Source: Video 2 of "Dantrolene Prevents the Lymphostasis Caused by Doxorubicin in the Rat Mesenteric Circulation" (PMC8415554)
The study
The authors image lymph flow in mesenteric lymph vessels of living, isoflurane-anaesthetised female Sprague-Dawley rats (5 to 7 weeks old). They test the chemotherapy drug doxorubicin, with or without dantrolene, a ryanodine receptor 1 antagonist, in the fluid bathing the mesentery.

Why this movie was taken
It is the example for doxorubicin without dantrolene, about 1 h after a rapid tail-vein infusion (10 mg/kg over 2 min). A loop of mesentery is exposed in a heated (37°C) chamber and a single lymph vessel is viewed by high-speed transmitted-light video. There is no fluorescent marker; the image is greyscale, one panel. Software tracks individual cells carried in the lymph, and vessel diameter, to calculate flow. Capture was at 300 frames per second; the playback rate and whether all frames were kept are not stated. No clock or scale bar is visible in the frames shown, and which side is upstream is not stated.

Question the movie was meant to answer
How do cells in the lymph move, and what does the vessel do, after doxorubicin infusion?

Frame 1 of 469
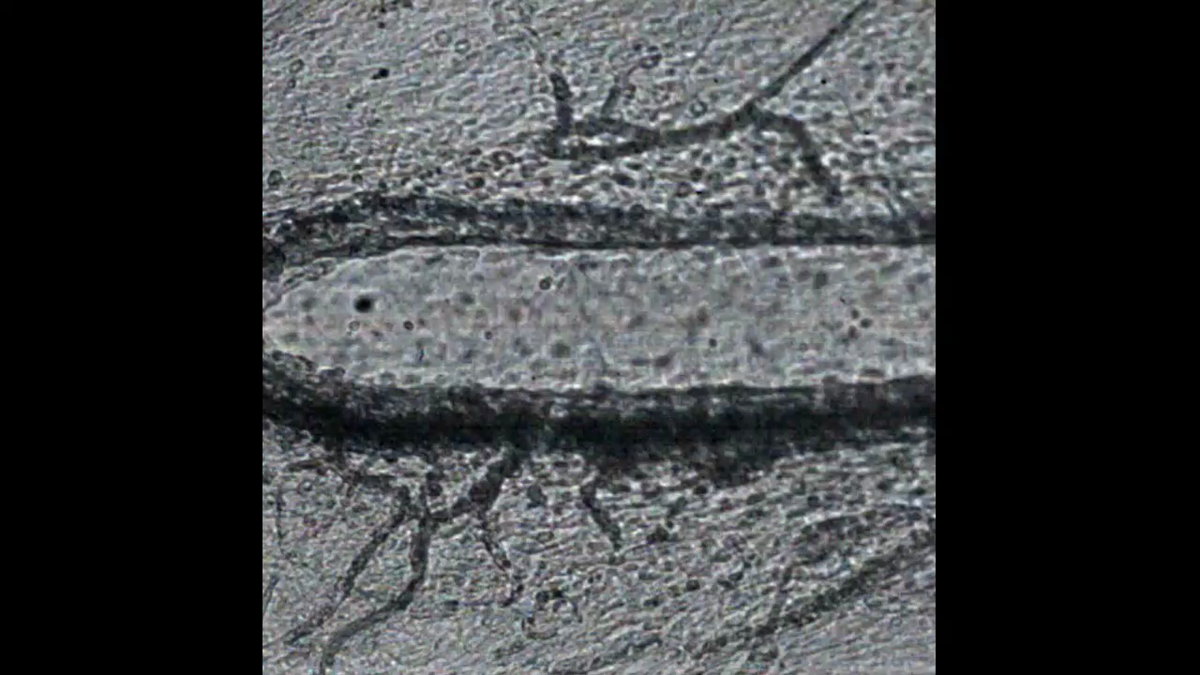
The mesenteric lymph vessel is the pale, wide channel crossing the field, a thin-walled tube that carries fluid, proteins and immune cells from the gut back toward the blood. Its lymph absorbs little light, whereas the dark, branching vessels alongside are probably blood microvessels, darkened by haemoglobin in packed red cells.

In collecting lymphatics generally, muscle cells in the wall fire rhythmic action potentials. Calcium enters and is released from internal stores, the segment squeezes, and one-way valves turn each squeeze into net forward flow. Doxorubicin is known from other work to open ryanodine receptors, the store's release channels. A leak there could raise calcium persistently, holding the muscle in tone and blunting the pump. The movie tests this about an hour after infusion by following wall position and drifting cells.

At this instant the lumen is open and holds scattered small round cells, probably mostly lymphocytes, some sharp and others blurred because they lie at different depths. One larger, very dark body could be a cell clump or an out-of-focus cell. The channel narrows toward one end, perhaps at a valve or constriction, but no leaflets are clear. A single frame cannot reveal whether the lymph is moving or the wall is contracting.

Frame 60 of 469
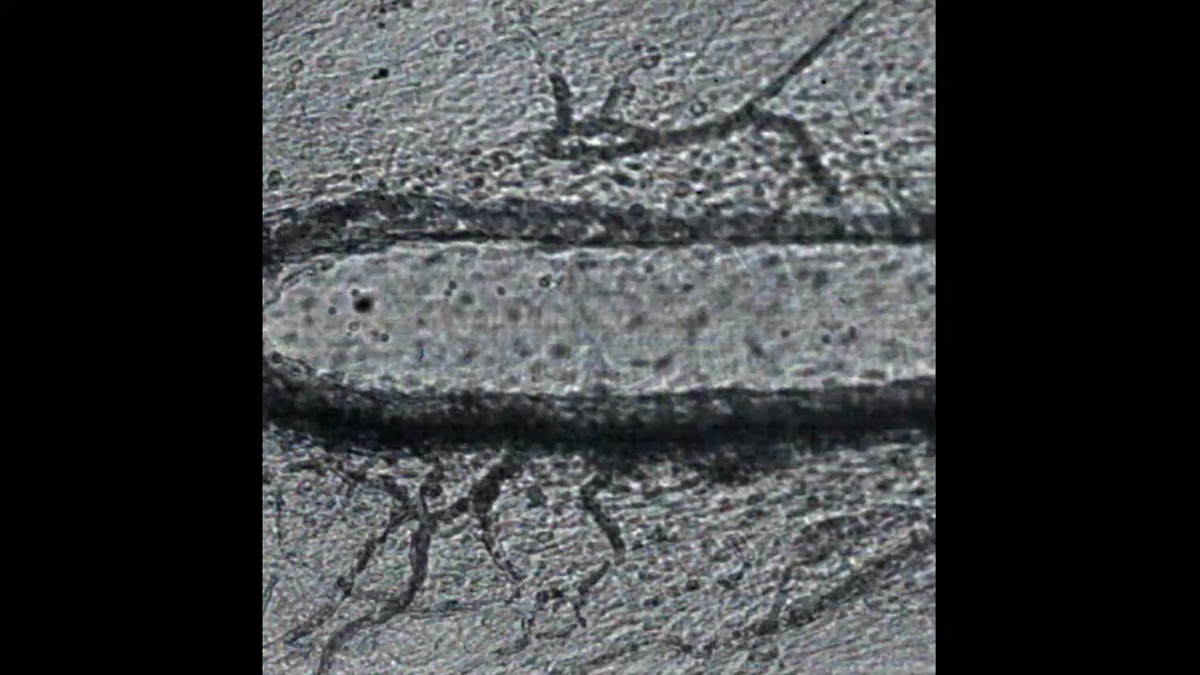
Lymph moves in a stop-and-go stream while its vessel stays open and fills slightly, with no squeeze. Free cells first drift away from the narrowed end and slow until they almost stop at about frame 20. They surge from about frame 28, at the fastest covering about a third of a lumen width per frame, then slow again. From about frame 53 all of them slip back toward the narrowed end, a close pair and its single neighbours keeping their spacing, as expected for passengers in fluid.

The lumen widens gradually by about 3 to 6%, so the muscle is slack and the entering lymph probably stretches it. The local wall does not squeeze at any of these changes in flow, so pressure swings made elsewhere, perhaps by contracting or relaxing neighbours, probably drive them. Which way is downstream is not yet clear. If every 300-per-second frame was kept, only about 0.2 s has passed, too short to call the pump silenced by doxorubicin.

My earlier note counted too many drifting cells: the large dark body, several rings and many blurred spots stay fixed, so they may be wall-attached, or in the tissue above or below. In a side capillary, a dark column appears where the channel looked empty, probably red cells entering, so the surrounding microcirculation still carries blood.

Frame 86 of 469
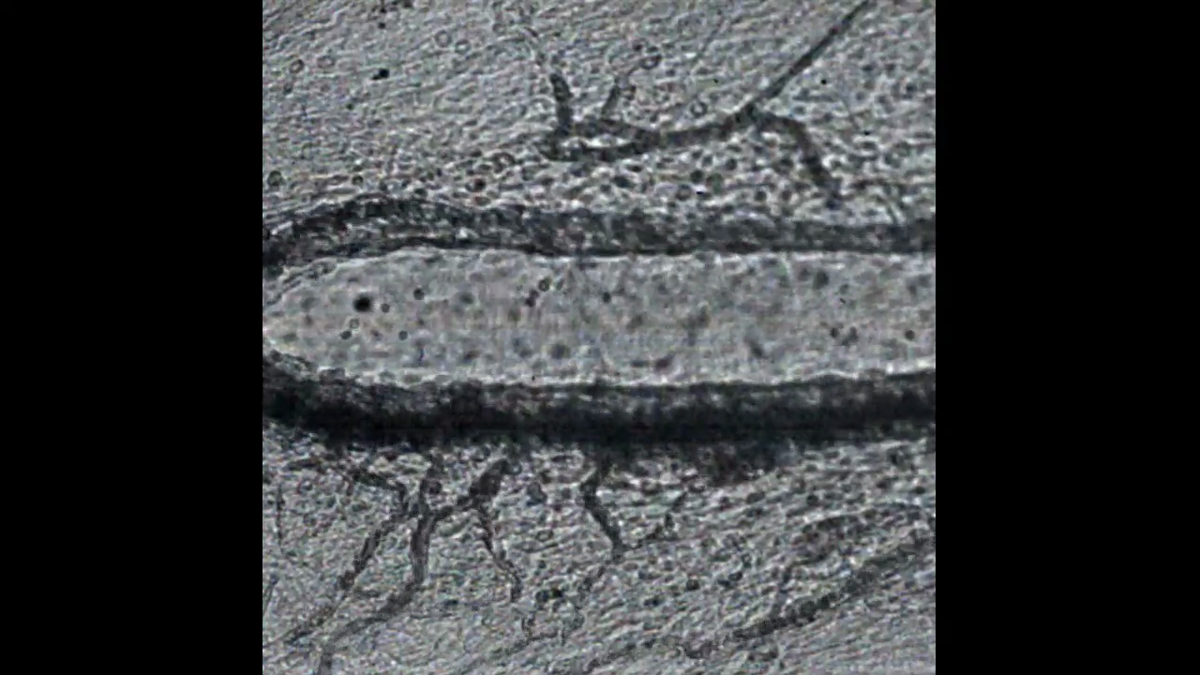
The vessel wall now squeezes, and lymph moves away from the narrowed end, opposite to the drift noted before. A close pair of cells and a single neighbour first slip slightly toward the narrowed end and hesitate. They then travel away from it, fall back briefly, and make their longest move away as both walls come together. The lumen narrows by roughly a tenth while nearby tissue landmarks hold still, so tissue drift is unlikely. The single cell pulls ahead of the pair in that last step, perhaps because it rides in faster lymph.

The muscle probably contracted and displaced fluid, so some contractility survives about an hour after doxorubicin, though one squeeze cannot show whether it is weakened. The earlier reversals suggest small pressure swings and no firm valve check here, but which way is downstream stays unknown.

My 0.2 s estimate now looks doubtful: this narrowing takes only about four frames, or 13 ms at full rate, far faster than lymphatic muscle usually shortens, so frames were probably skipped.

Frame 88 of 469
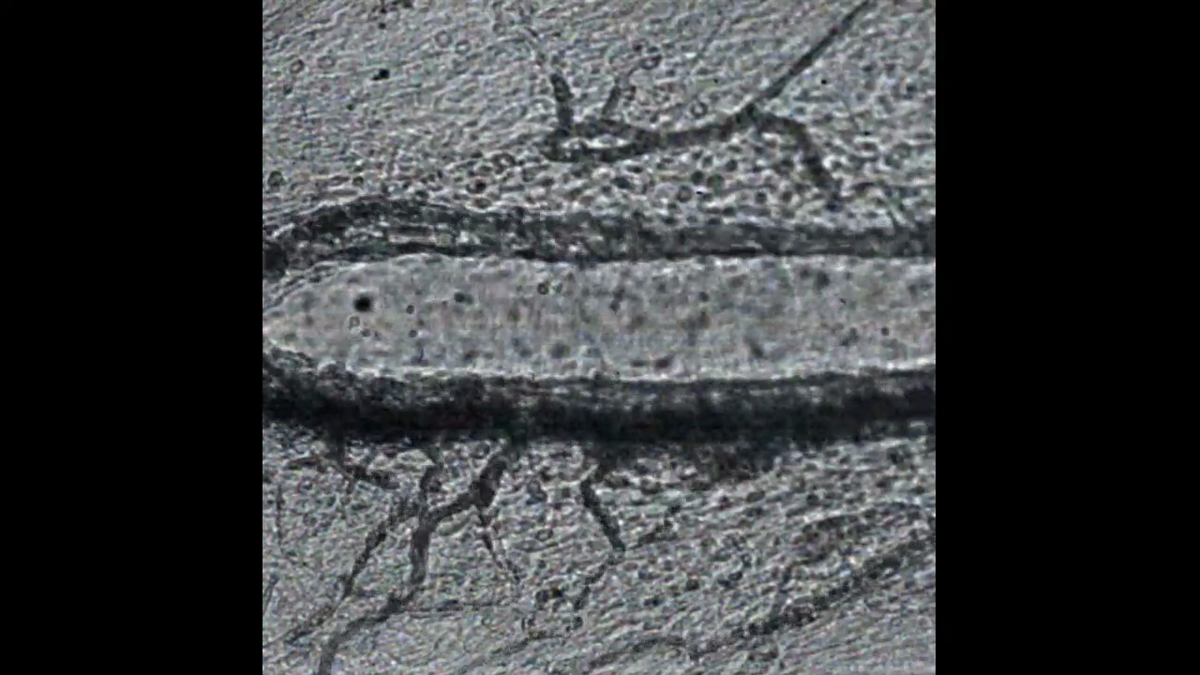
The squeeze continues, and lymph now streams steadily away from the narrowed end. Both walls keep closing in, taking roughly another tenth off the diameter, while the surrounding tissue and the fixed dark body stay put.

Speed rises with distance from that end. Cells near it advance only a little per frame, a cell further along nearly twice as far, and the close pair and its leading neighbour three to four times as far. A cell near the lower wall lags, as wall drag would predict. This gradient is what contracting walls produce when little fluid enters behind them: each stretch adds its displaced volume to the flow. No cell is seen moving toward the narrowed end.

I earlier saw no firm valve check, but a shut valve probably lies at or beyond the narrowing, which would make downstream the direction of flow now. A chance stagnation point remains possible. The muscle still pumps after doxorubicin; whether less strongly than before cannot be judged.

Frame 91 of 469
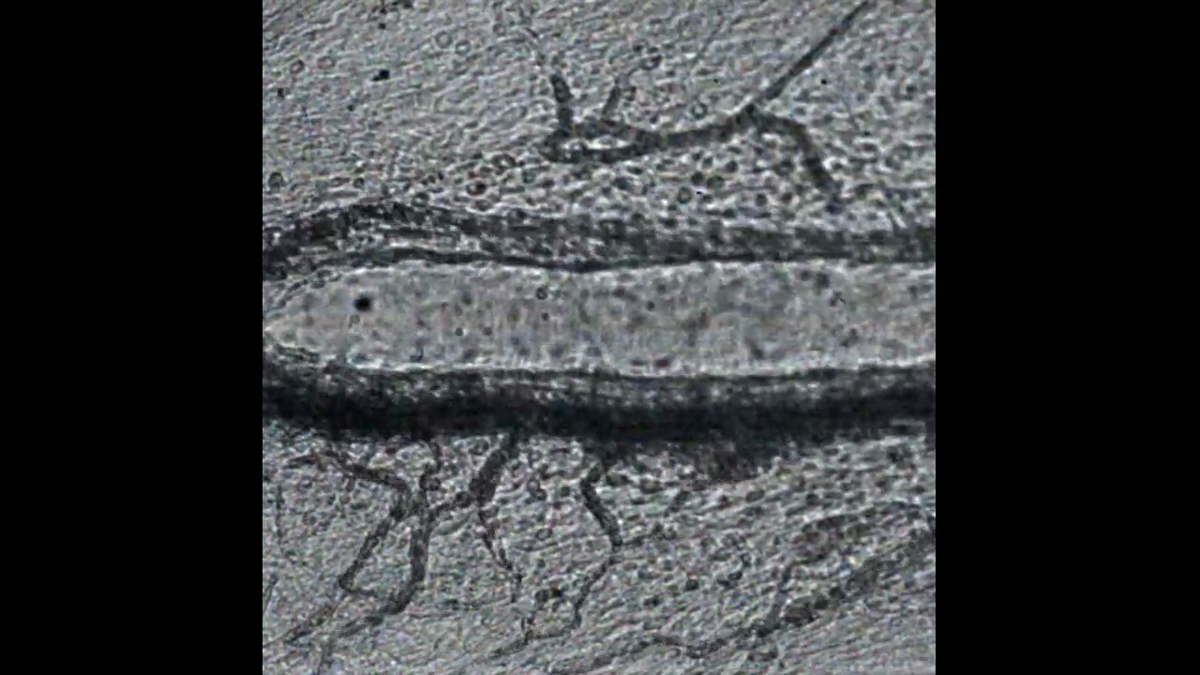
Ejection accelerates, and by the end of this interval the segment is probably no longer sealed behind. Both walls move inward again, removing roughly another tenth of the diameter, and the flanking dark blood vessels are drawn in with them, so they are probably tethered by connective tissue.

The along-vessel gradient persists: cells near the narrowed end travel least and the leading ones most. At first their steps are only a little longer than wall closure alone could produce. In the last two frames they outrun it: a cell near the narrowed end goes from about a tenth of a lumen width per frame to a fifth and then probably more than two-fifths, and those ahead also take their longest steps last. The walls do not close any faster, so lymph must now be entering from behind. The inlet, perhaps a valve, therefore seems to have stayed shut for only about the first seven frames of the squeeze. No entering cell is seen yet. Nothing turns back, so this direction is probably downstream.

Calcium-driven shortening of wall muscle probably powers the squeeze, so doxorubicin has not abolished phasic pumping here. Nearby capillaries show shifting dark columns, probably red cells, so blood flow continues.

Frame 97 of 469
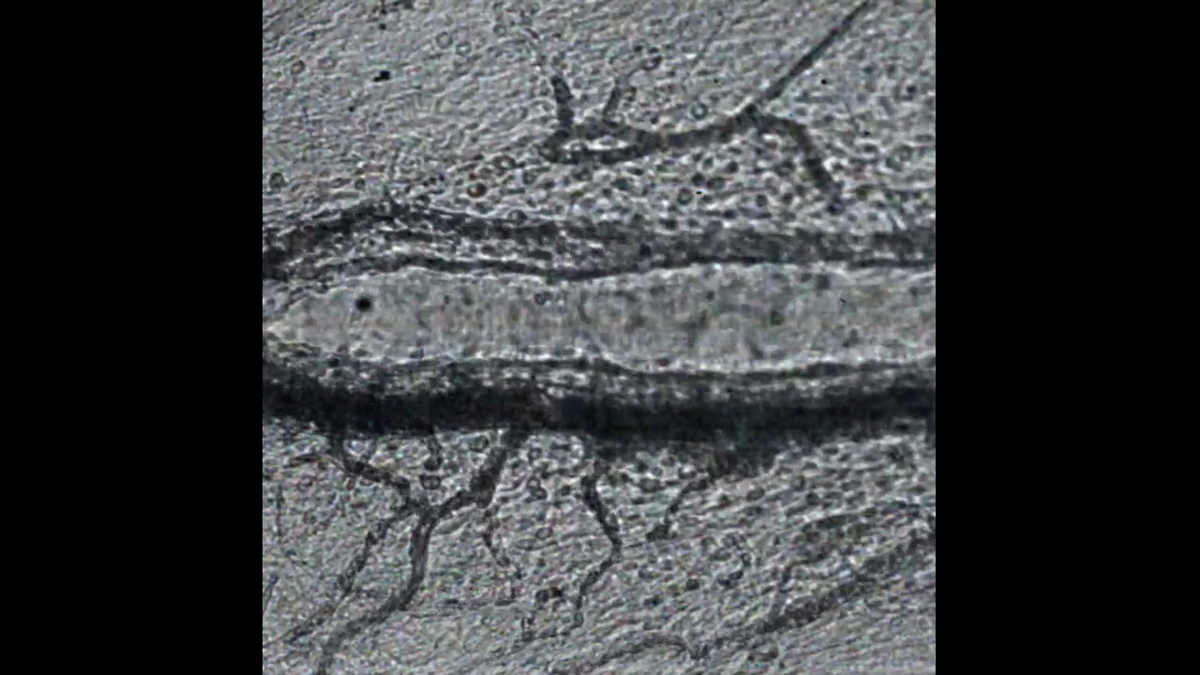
Lymph now streams into this segment through the narrowed end while the muscular wall is still shortening. Two small cells appear one after the other beside the fixed dark body near that end. Each then probably moves about one lumen width per frame into the segment, though these matches are tentative at such speed. The earlier cells have already been swept along and out of reach of tracking.

These arrivals are direct evidence that the inlet, and any valve there, is open. Local squeezing alone cannot explain such speed, so a contracting neighbour behind this end probably pushes lymph through, which keeps this direction the likely downstream one.

The lumen loses roughly another sixth of its width at mid-segment, forming a slight waist, but only about 5% farther along, so shortening is uneven. A ring-shaped cell shifts inward with the upper wall, supporting attachment there. Nearby, a dark column extends along one capillary branch as another loop pales, consistent with intermittent red-cell flow.

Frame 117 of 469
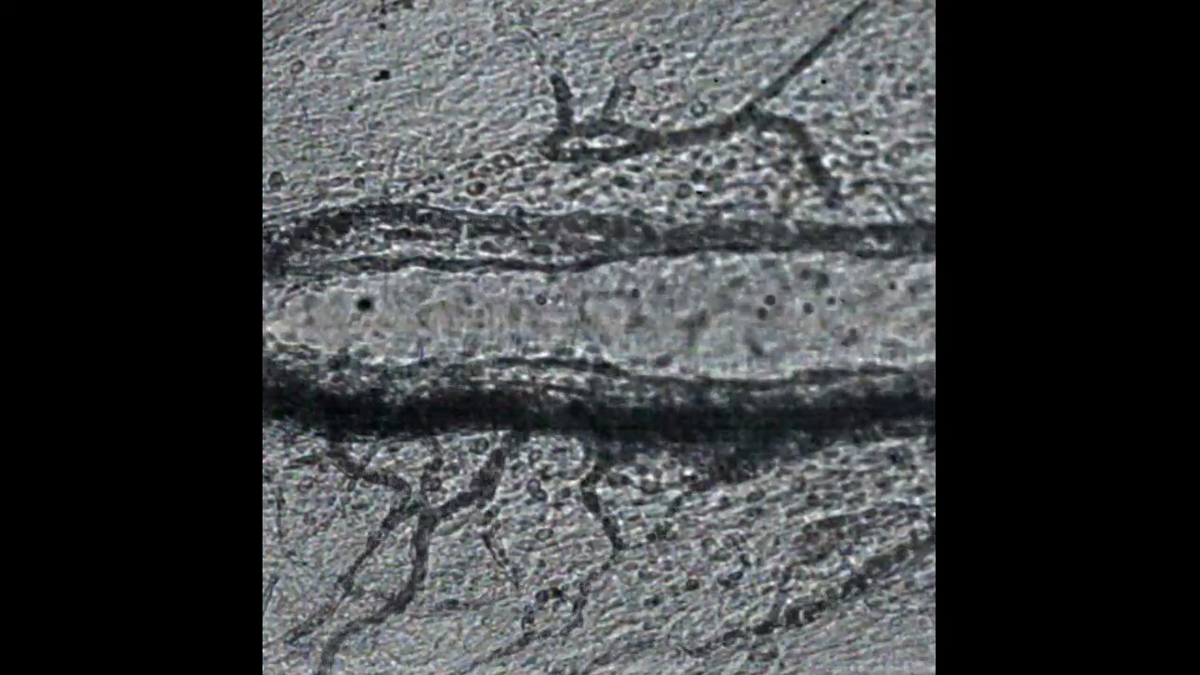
The squeeze reaches its deepest point and then gives way to refilling. The waist goes on narrowing until about frame 102 to 105, when it holds roughly half its width before the beat; the stretch beyond never loses much more than a quarter and reopens first, by roughly 15 to 20%. The narrowed end hardly changes. Neighbouring blood vessels move outward with the reopening walls. The muscle is probably relaxing as calcium is pumped out or back into stores, so doxorubicin has not locked this stretch in tone.

Lymph keeps entering from the narrowed end, but more slowly than at peak ejection. Cells beyond the waist slow to under a tenth of a lumen width per frame at about frame 109, then speed up again without turning back. That lull may mark the switch from ejection to filling. Cells coming through the waist travel several times faster than those ahead and bunch up behind them. The tighter waist must carry the same flow faster, and the widening segment beyond probably stores part of it.

Forward inflow during relaxation strengthens the case for this direction being downstream, with pressure behind probably helping to fill the segment.

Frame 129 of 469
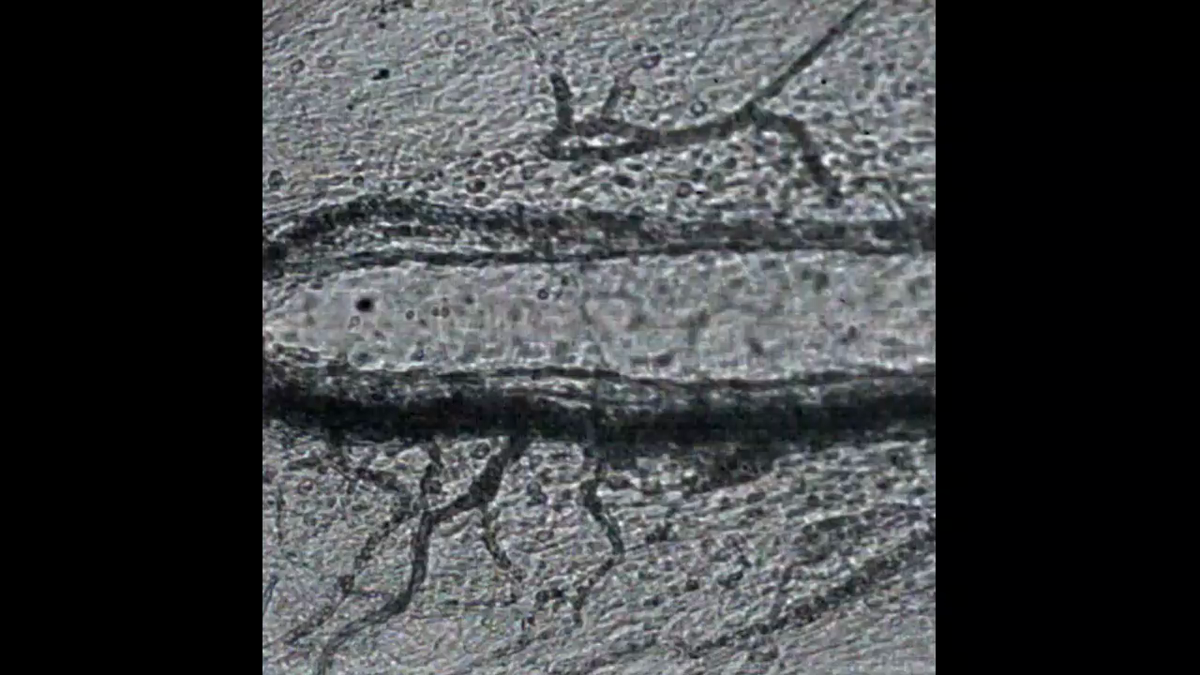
The segment continues to refill, and relaxation now reaches the waist. The lumen there widens gradually by roughly 15 to 20%, and the blood vessels on both sides move outward with it. The stretch farther along, which opened earlier, hardly changes. The waist muscle probably began relaxing later or had shortened more, so wall tone falls unevenly but does not stay locked after doxorubicin.

Lymph still flows away from the narrowed end. The leading cells leave the far end of view, while a cell near the upper wall advances about a quarter of a lumen width per frame without stopping or turning back. In the last few frames other cells come in past the fixed dark body nearer mid-stream, covering more than half a lumen width per frame, as expected for faster central lymph. Continued inflow during widening fits filling from behind through an open inlet.

The ring-shaped cell moves outward with the upper wall, strengthening the case that it is attached.

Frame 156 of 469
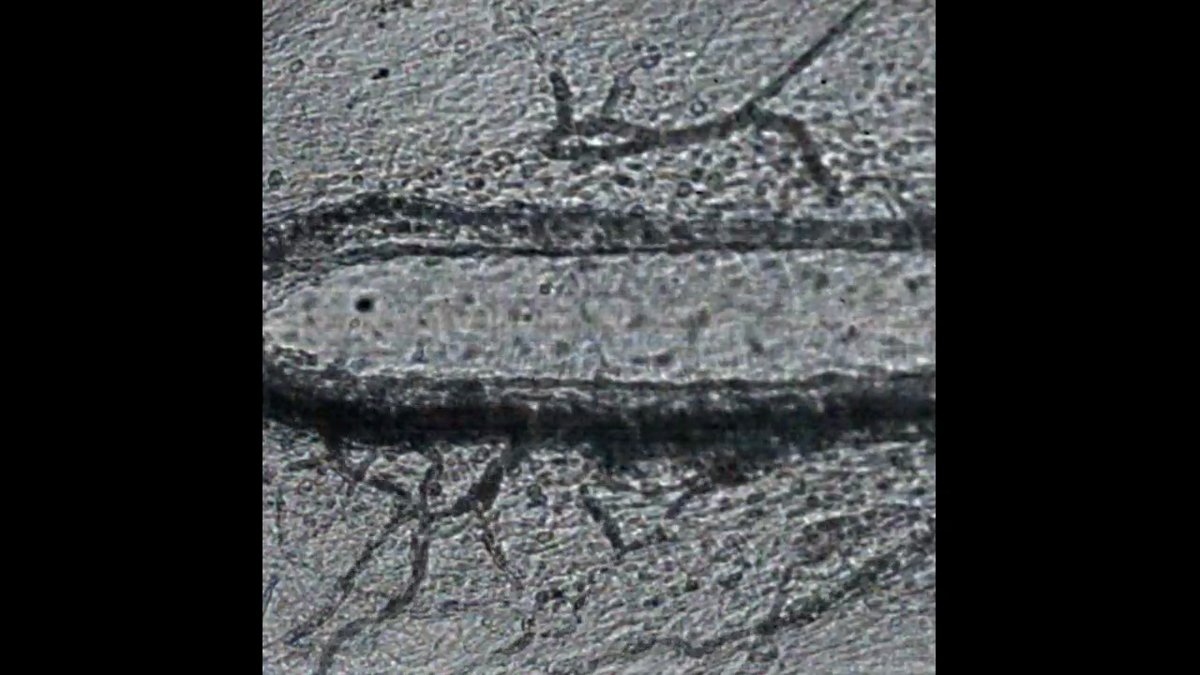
The lymph vessel is still refilling, and its waist is nearly gone. The lumen there widens by a further 15 to 20%, gradually and by similar amounts at both walls, until it is only slightly narrower than the stretch beyond. This opening has spread over far more frames than the squeeze did, so relaxation is slower than contraction, consistent with muscle losing calcium gradually. Doxorubicin has not prevented relaxation here, but the waist is still well short of its width before the beat, so some tone remains.

Lymph runs forward through the whole interval with no reversal. Mid-stream cells enter past the fixed dark body and cover roughly two-fifths of a lumen width per frame, after a faster start, while the cell near the upper wall keeps a slower, steady pace, as wall drag would predict. Widening this gradual cannot account for such speed, so most of the lymph is passing through, driven by a pressure difference along the vessel. The ring-shaped cell stays in place along the vessel while shifting slightly outward with the upper wall, further supporting attachment.

Beneath the vessel, one capillary's dark column shortens while a side branch darkens, probably as red cells are redistributed between branches.

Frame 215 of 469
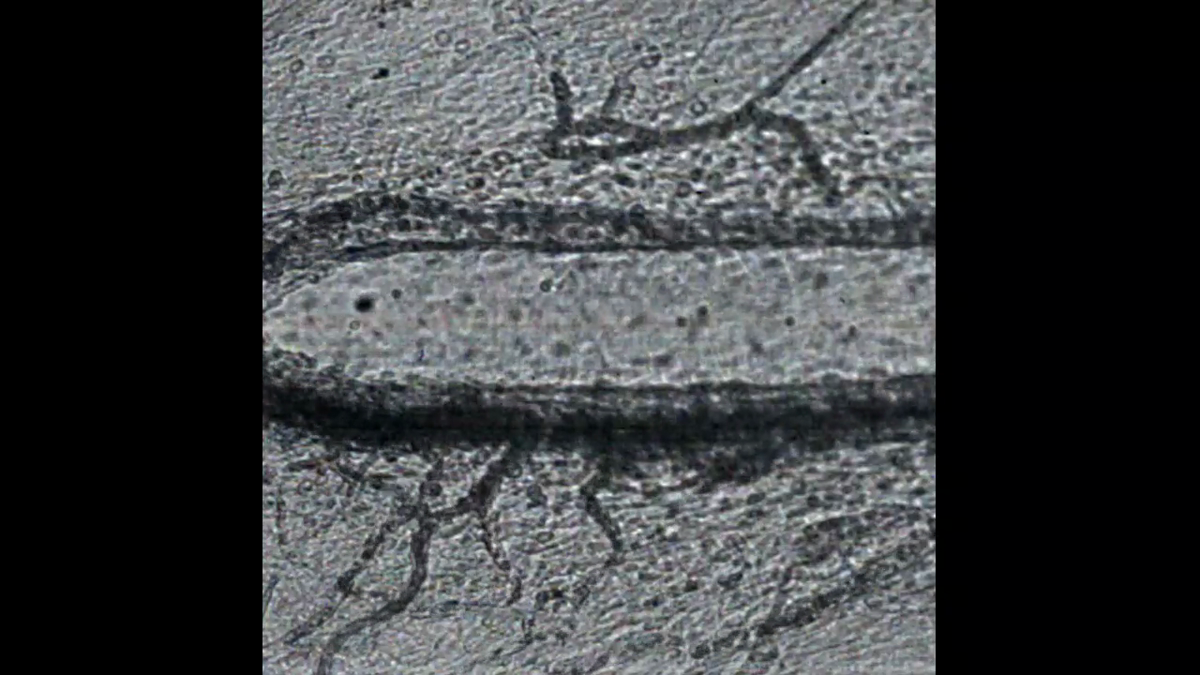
The vessel is between squeezes, with slackening walls and lymph passing through ever more slowly. Its waist still gains 8 to 11%, against about 4% in the stretch beyond, and the ring-shaped cell shifts slightly outward with the upper wall. Relaxation has slowed but is not finished: mid-segment is still roughly a tenth narrower than just before the beat. The remainder is probably passive stretch by incoming lymph or slow loss of muscle tone. Doxorubicin is not causing progressive constriction over this interval, though its effect on resting diameter or beat frequency cannot be judged.

Cells keep entering through the narrowed end and travel forward throughout, so the inlet is open. Their pace falls from about two-fifths of a lumen width per frame to about a tenth, with one partial recovery midway and no reversal. Lymph is probably being let through by a pressure difference that runs down as the segment behind empties or the one ahead fills.

In collecting lymphatics generally, filling stretches the muscle and hastens its next action potential. Nearby capillaries still exchange dark and clear stretches, consistent with continuing red-cell traffic.

